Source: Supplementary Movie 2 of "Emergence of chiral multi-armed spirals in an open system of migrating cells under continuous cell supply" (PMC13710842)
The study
The authors use KI-5, a non-chemotactic mutant strain of Dictyostelium discoideum that does not aggregate by chemotaxis when starved. They film populations migrating out of a cell pellet on non-nutrient agar, study the behaviour of cells at low density, and compare the experiments with computer models of self-propelled particles.

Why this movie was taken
It is the cell-cell interaction assay at low density. Cells were scraped with a pipette tip from a dense region near the pellet, moved to a fresh non-nutrient agar plate and left for 2 h at 21 °C before filming. No fluorescent marker: this is grey-scale DIC, 10× objective, on an inverted microscope. One field is stitched from 2 × 2 tiles, so the faint vertical and horizontal seams are imaging artefacts. A cell is about 20 µm across; larger objects are groups of cells. The paper does not say what the tiny background specks are. One image every 10 s, clock printed from 0 to 3600 s. Scale bar 200 µm.

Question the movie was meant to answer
How do single cells and small groups move at low density, and what happens when they meet?

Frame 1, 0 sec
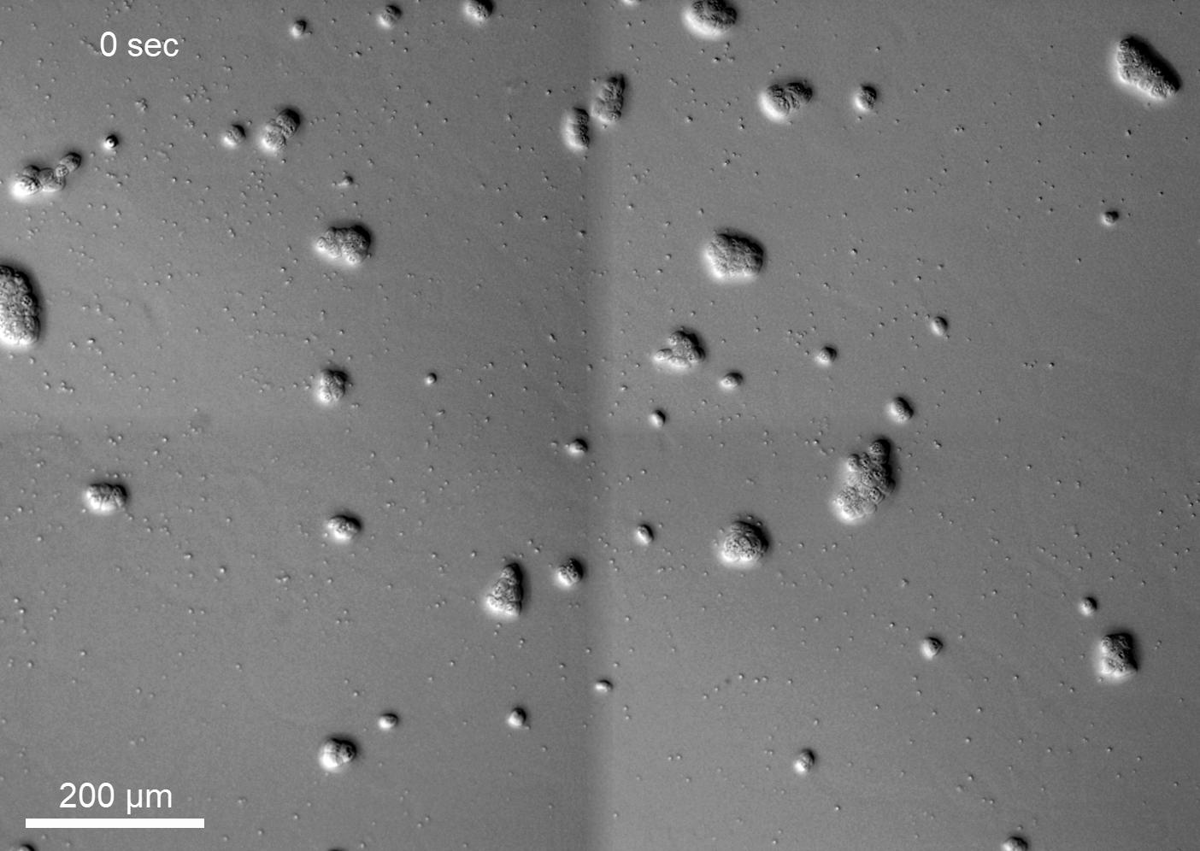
The system is a sparse population of starved *Dictyostelium* amoebae crawling on agar by actin-driven protrusion and rear contraction, gripping both the agar and each other. In wild-type cells, starvation starts relayed cAMP waves that draw cells together from a distance. KI-5 cells do not aggregate that way, so contact itself becomes the main candidate for organising them. In earlier work on KI-5 itself, cells at low density followed one another in single files after head-to-tail contact, and loss of the adhesion protein TgrB1 weakened this following (PMC7213982). The assay asks whether meeting cells stick, follow, merge or separate, and whether a group moves as one unit.

At clock 0 the population is already a mixture of lone cells about 20 µm across, pairs and small clumps, and cohesive groups up to roughly 100 µm long. Cell outlines remain visible inside the groups, so these are adhering individuals rather than fused cells. Most groups are compact, but one near the left edge is strung out as a short chain, which could be a file of followers or simply a loose clump. Scraping may have left pieces intact, or cells may have joined during the 2 h wait; one frame cannot separate these. Open agar isolates most units, so later contacts should be traceable. Direction and speed are not yet known.

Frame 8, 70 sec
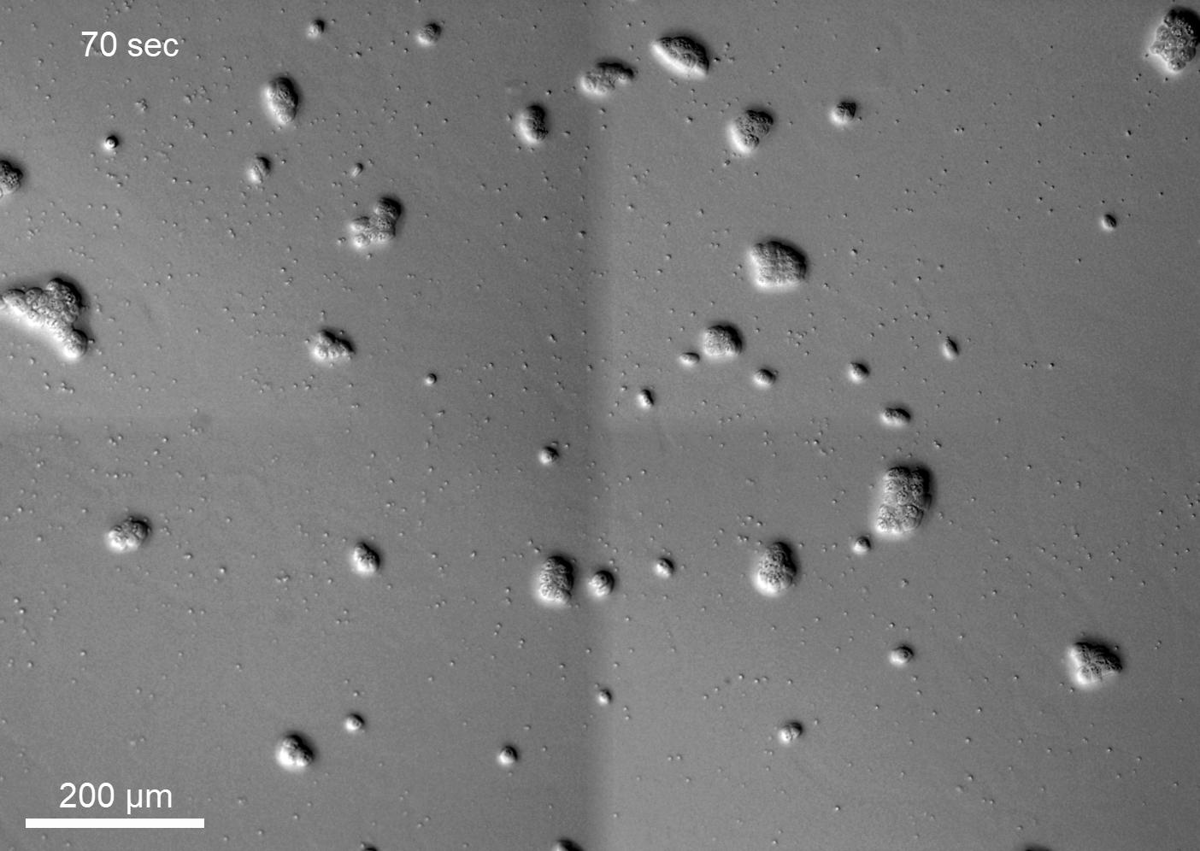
The cells and groups are crawling under their own power, and contact both builds and loosens the groups. Compact groups moved about 45 µm in 70 s and most lone cells about 35–40 µm, that is roughly 0.6 and 0.5 µm/s, faster than the 0.3–0.4 µm/s reported earlier for KI cells (PMC7213982). Groups hold together as they go, so their members' traction is probably partly aligned. Headings differ among neighbours, which argues against one shared attractant gradient, as expected for KI-5.

A lone cell beside the group at lower right met it and was taken in between about 40 and 50 s, which suggests adhesion forms within seconds. Adhesion also fails at the rear: the large group right of centre drew out a tail and left one cell behind by 70 s, and a smaller group above it shed its trailing cell. Probably those cells' pull or grip on the agar no longer matched the group's advance. Two adjacent groups near the top moved apart, so proximity does not guarantee merging. The left-edge chain bunched up as it crawled out of the field, so it was not a lasting file.

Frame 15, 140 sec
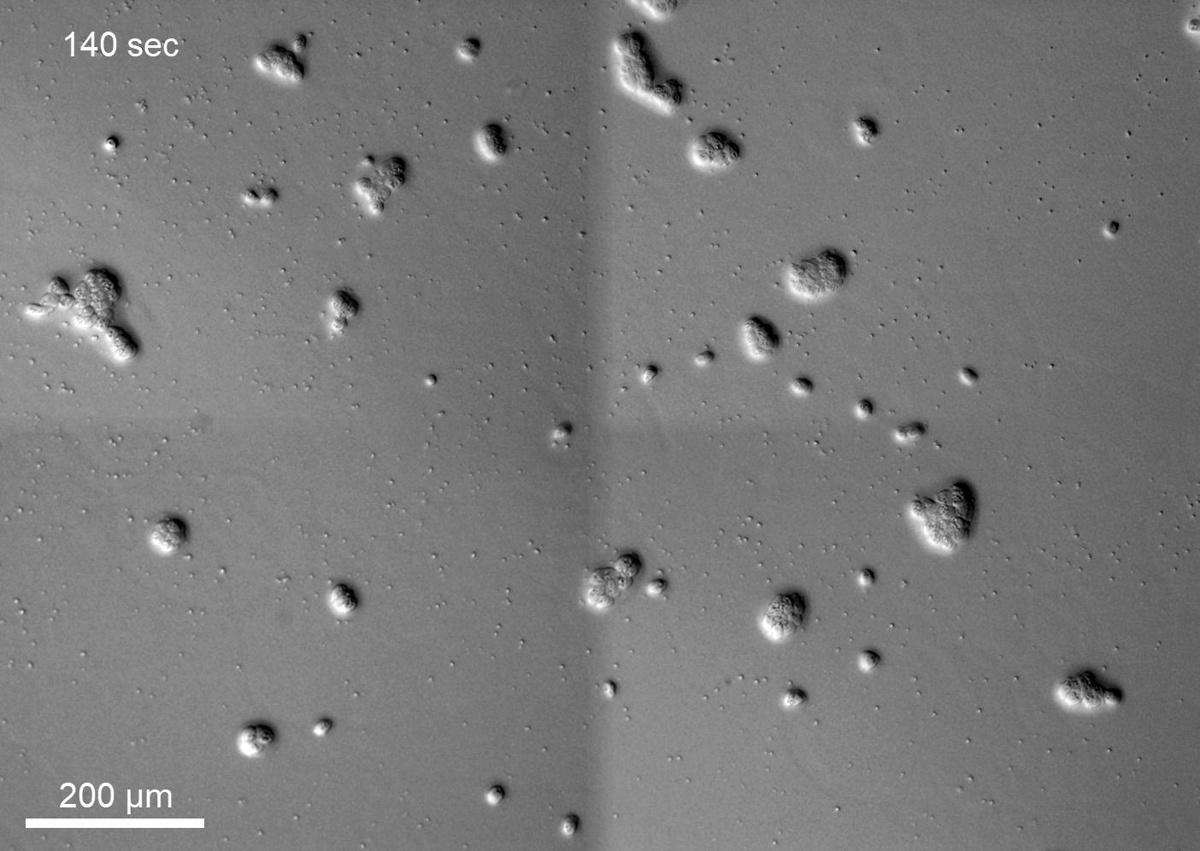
Contact now joins whole groups as well as single cells. Near the top, one of the two groups that had just moved apart met a different, larger group at about 100 s, and the two were one elongated body by 110 s. Parting from one neighbour therefore does not stop a group from adhering to the next. The body's ends then swung in opposite directions with little net advance, as expected if adhesion coupled two sets of cells still pulling on different headings. Below centre, a small clump and a larger group joined by about 120 s, but their two lobes remain distinct, so attachment is quicker than rearrangement into a compact group.

Internal pull can also deform a group: the large one that entered at the left edge spread into three lobes, probably through competing traction. The two cells shed earlier on the right have not rejoined, and the gaps behind their groups widened. Near the upper left, a doublet drew apart into two barely touching cells. Two small, round bodies have stayed put, perhaps quiescent or dead cells, which argues against passive drift.

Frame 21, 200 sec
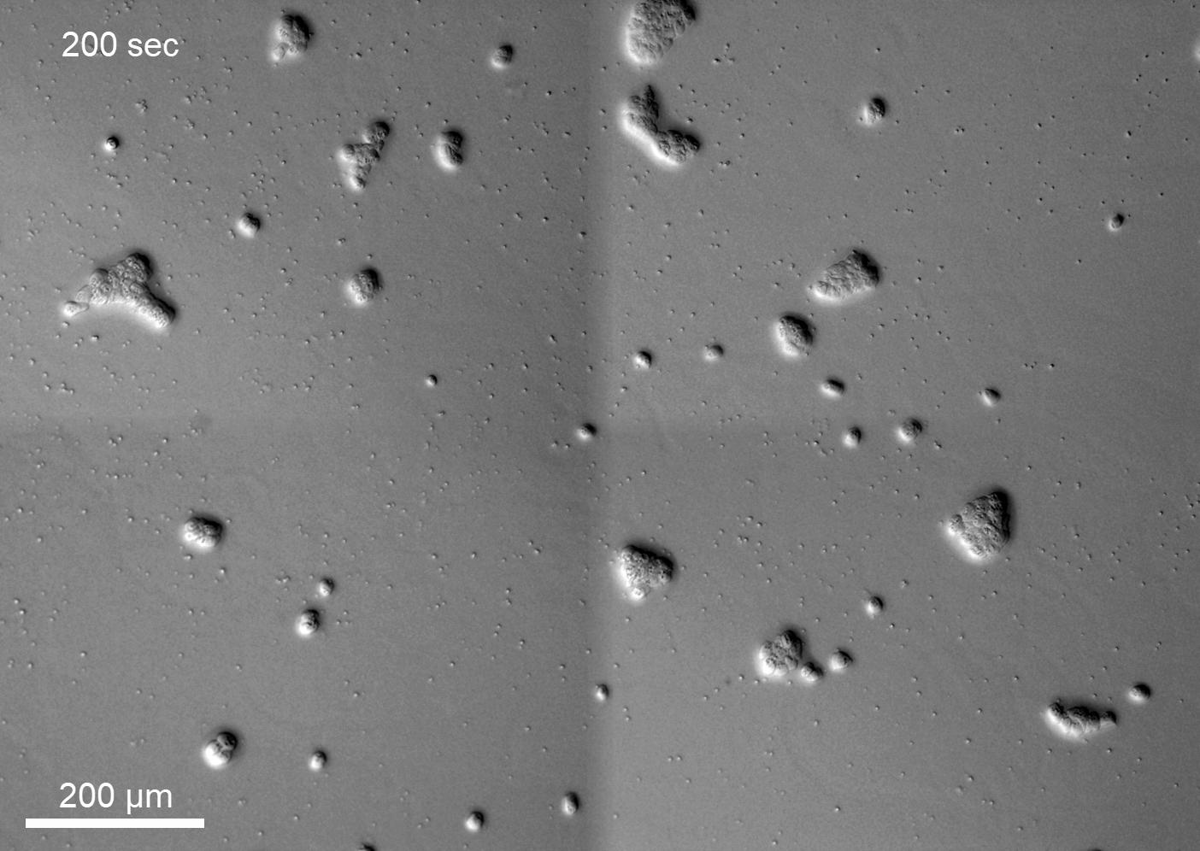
Cohesion here looks dynamic: adhered cells keep rearranging, so a contact can mature into a compact group, stretch, or fail. Near the top, adhesion pulled one group apart. The elongated body touched the large group entering from the edge at about 160–170 s, and as the two separated its neck thinned. By 190 s the clump at the contact had gone over to the large group, so an encounter can end in an exchange of members. The remainder met the round group beside it by 190–200 s, giving a bent aggregate.

Below centre, the two-lobed group took in the lone cell beside it by about 160 s, rounded up, and then moved off as one wedge. Merging therefore ran from contact to shared advance within about a minute, probably as members slid past one another and aligned their traction. The upper-left doublet closed up again within about 20 s and stayed together, so its near-separation was only a stretch.

Losses continue: the lower-right group shed a cell that moved the opposite way, and a small unit left of centre split. Below the centre-right group, one cell attached and another closed in behind it, a possible file. The three-lobed group advanced without tearing.

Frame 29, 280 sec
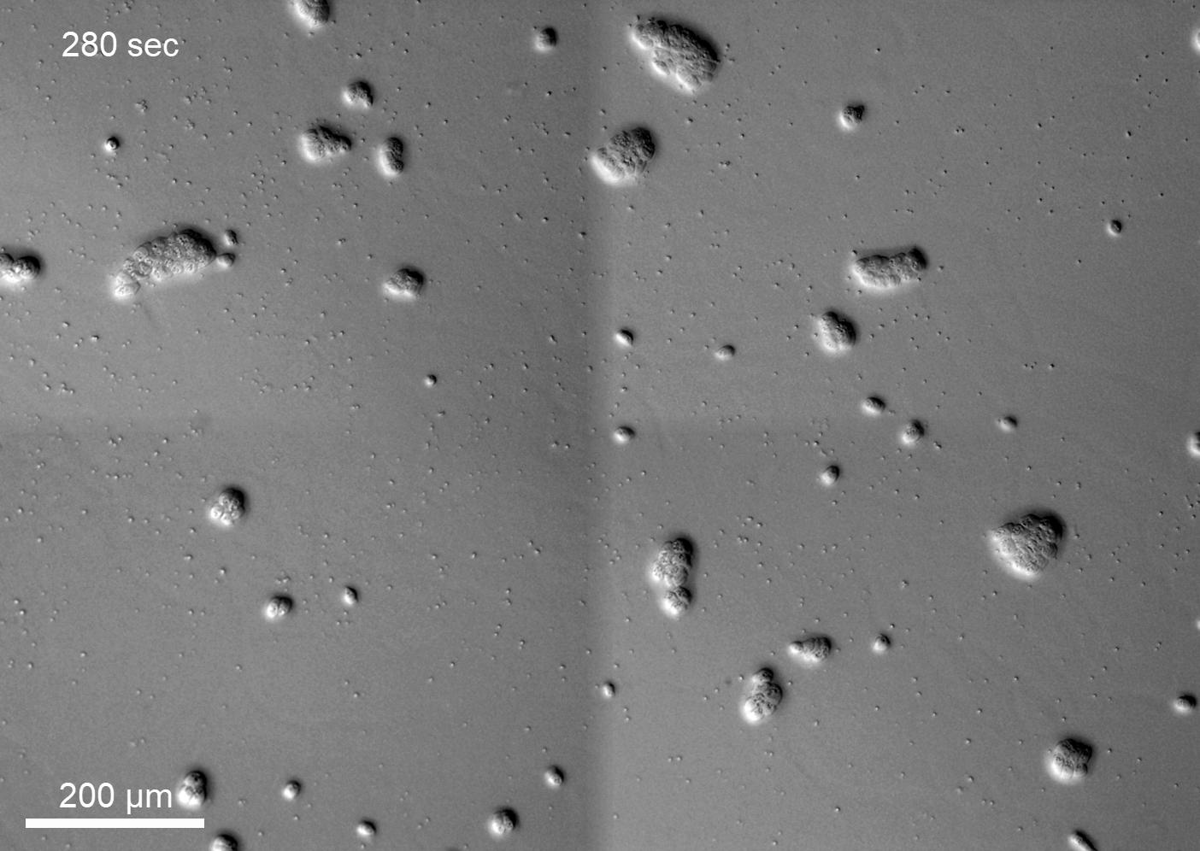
Merged groups are resolving their internal tug-of-war into a shared heading, while contact alone does not guarantee that cells stay together. The three-lobed group at the left drew in its lobes by about 240 s and advanced about 60 µm as one elongated body with a narrow tail. Probably its members slid past one another until their traction aligned. The doublet ahead of it separated into two cells by 270 s; by 280 s one touched the group's front, too recently to say whether it will be absorbed.

The bent aggregate near the top also became compact by 240 s and moved away from the larger neighbouring group, which kept the clump it had gained. Their contact thus transferred cells without joining the two groups.

The possible file below centre-right broke down: its trailing cells bunched into a small clump, perhaps with some group members, and parted from the main group by about 260 s. The wedge below centre stretched and narrowed behind its front without yet splitting, while the upper-left group shed a small unit.

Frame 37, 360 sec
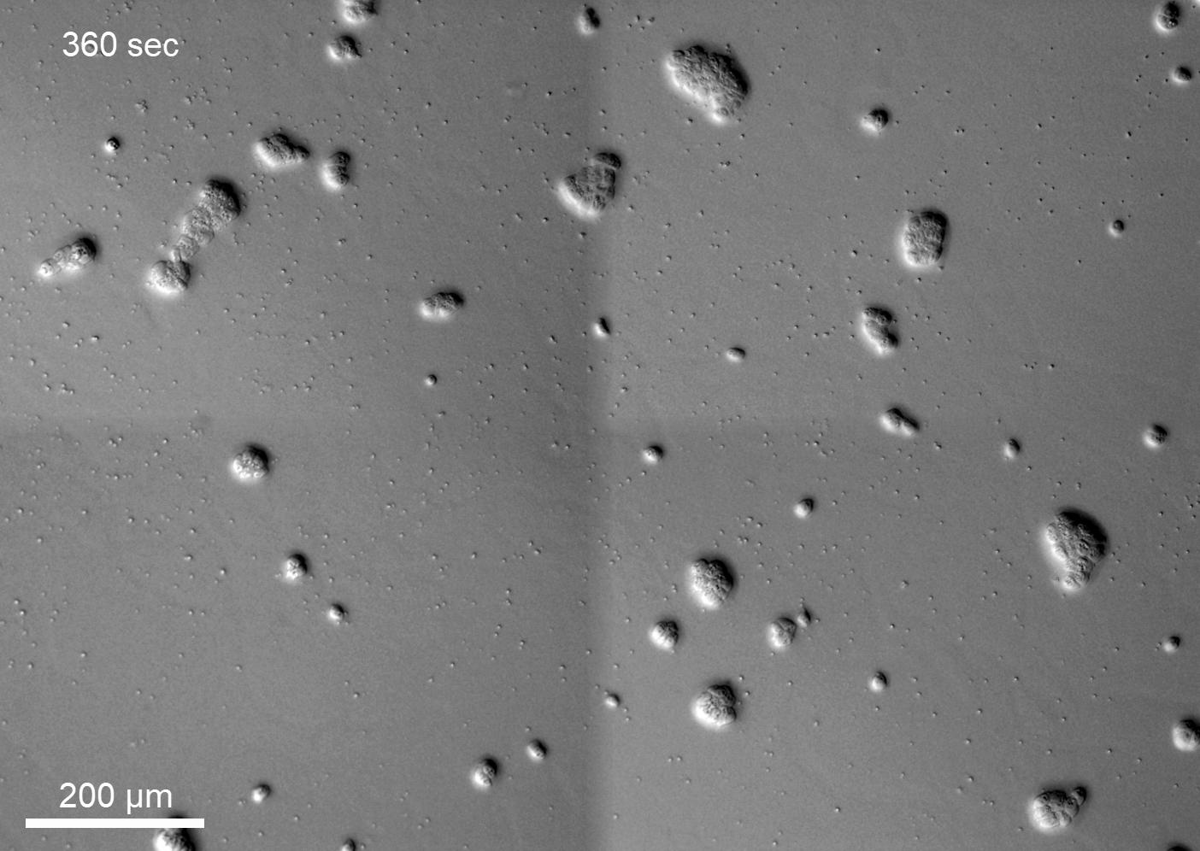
Contact and separation are running side by side, so group size looks like a shifting balance of adhesion against diverging traction. The wedge below centre parted at its neck by about 310 s; its front rounded up and the shed clump moved off the other way. Both pieces kept crawling, so the rear was probably pulling on its own heading rather than just losing grip.

Joining continued elsewhere. Two lone cells below the centre-right groups met by about 310 s and were compact within 10 s, then drew out again but stayed attached. A unit entering from the lower edge was taken into the lower-right group between about 330 and 350 s.

The left group absorbed both small cells at its front by 310 s, settling that open question. Its shared heading did not hold its shape, however: as the front advanced, the rear bunched into a lagging lobe joined by a narrower neck, still unbroken at 360 s.

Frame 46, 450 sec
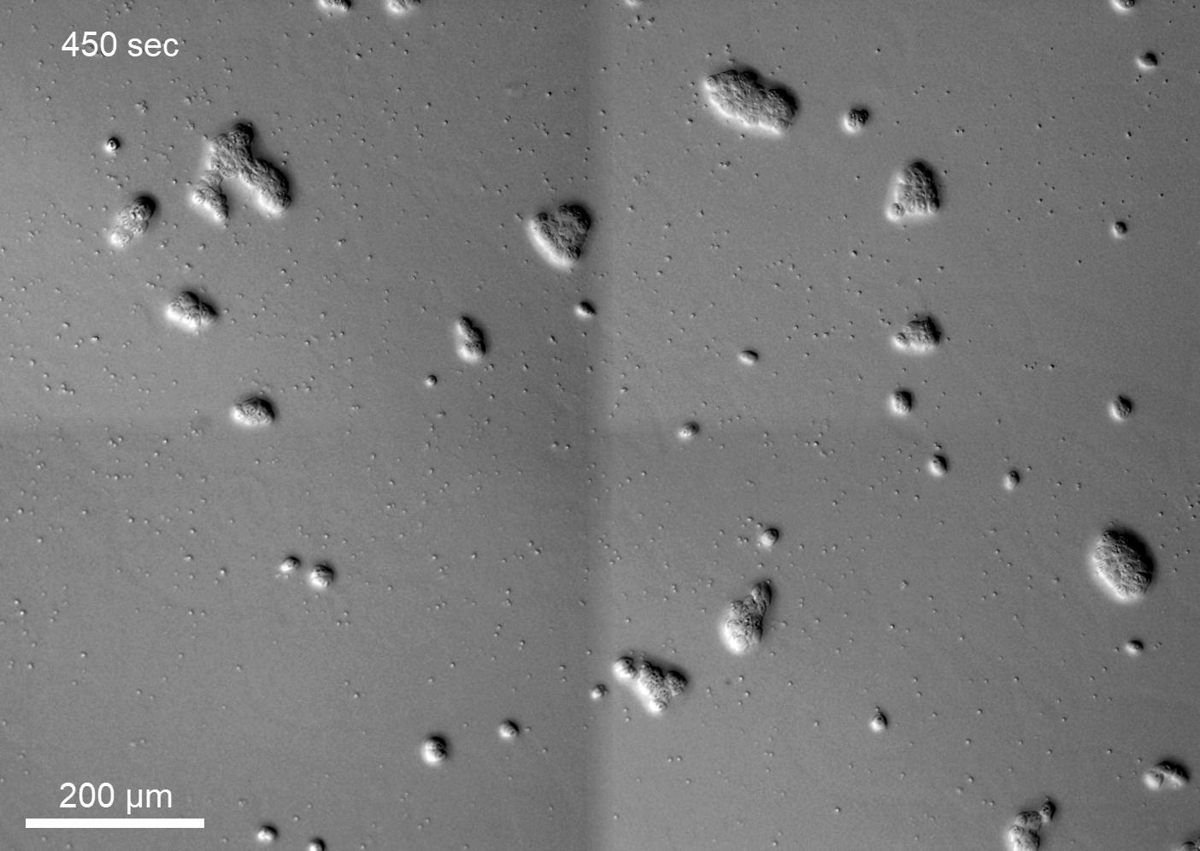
Adhesion is now rebuilding groups with new members, and the same unit can lose cells at one end while gaining them at the other. The left group's lagging lobe parted by about 390 s and crawled off on its own. At almost the same time the group's front met the neighbouring group, and by 420–440 s a third small clump had joined too. The resulting body is still three-armed, so the members probably have not yet aligned their traction.

Below centre, a small clump took up the cell beside it, then fused its contact with the larger group by 420 s; these became one wedge within about 30 s. The next group down attached to its small neighbour by about 440 s, but keeps separate lobes.

The two lone cells that met near 310 s separated by 380 s and ended roughly 80 µm apart, so pairing can be brief. Left of centre, a small unit split by 420 s, and one of its cells apparently joined an approaching cell: a partner exchange. The large right-hand group instead drew in its tail without shedding it.

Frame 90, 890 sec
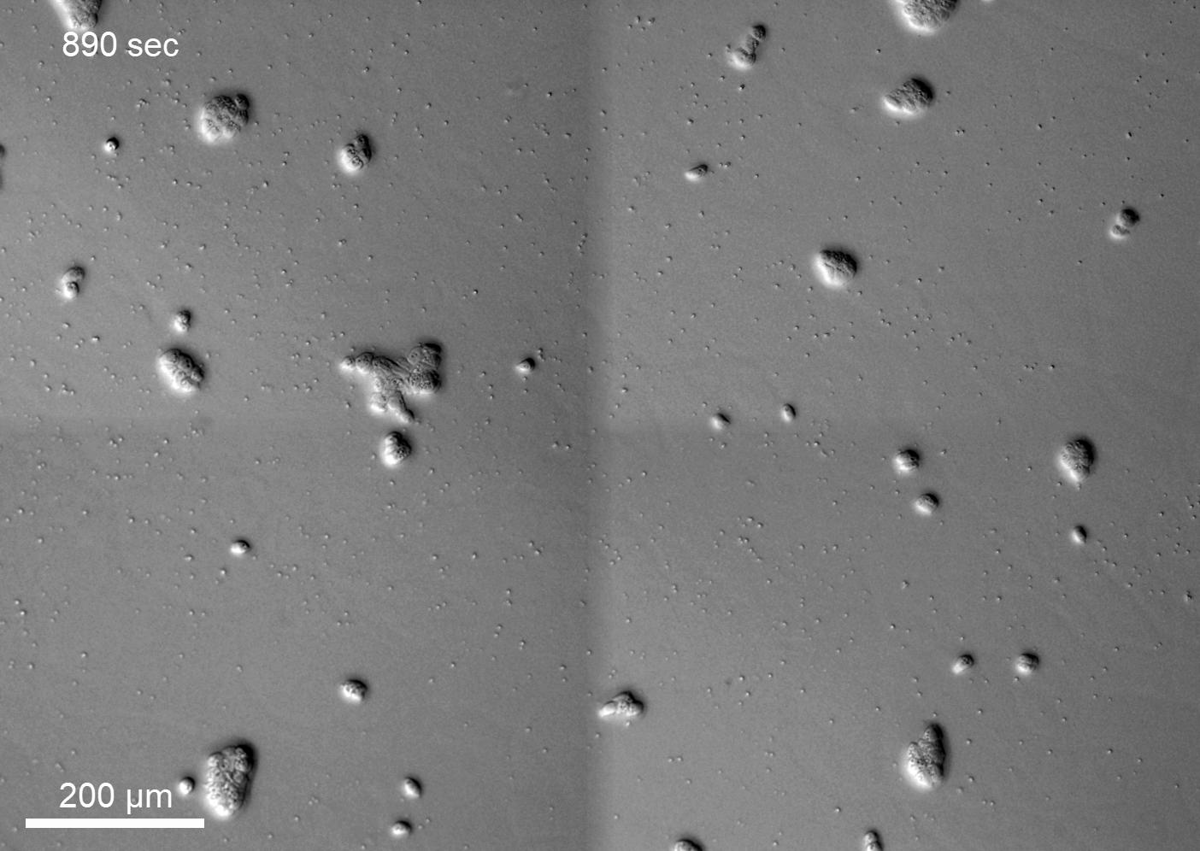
Fission and re-adhesion keep exchanging members between groups, so cells meet repeatedly without steady growth into one aggregate. The three-armed group at upper left parted by about 490 s: one arm left as a tapered wedge, while the rest went the opposite way, became compact and joined a neighbouring group by 600 s. This supports my guess of unaligned traction. The group left of centre stretched into a dumbbell by 600 s and split by 620 s. Its daughters then converged with the wedge, and by 820 s slender files of single cells linked them. At 890 s a new three-armed body had formed, with a round group just below it.

One of the stationary round bodies was overrun by a small clump at about 600 s, then reappeared in the same place by 720 s. That clump did not carry it off, so it probably grips the agar or is stuck to it.

Below centre, one group lost its rear clump by 490 s but its front kept travelling, about 250 µm in total. Its neighbour became compact, was drawn into strings by 680 s and lay in separate units by 760 s, showing that compactness does not ensure lasting cohesion.

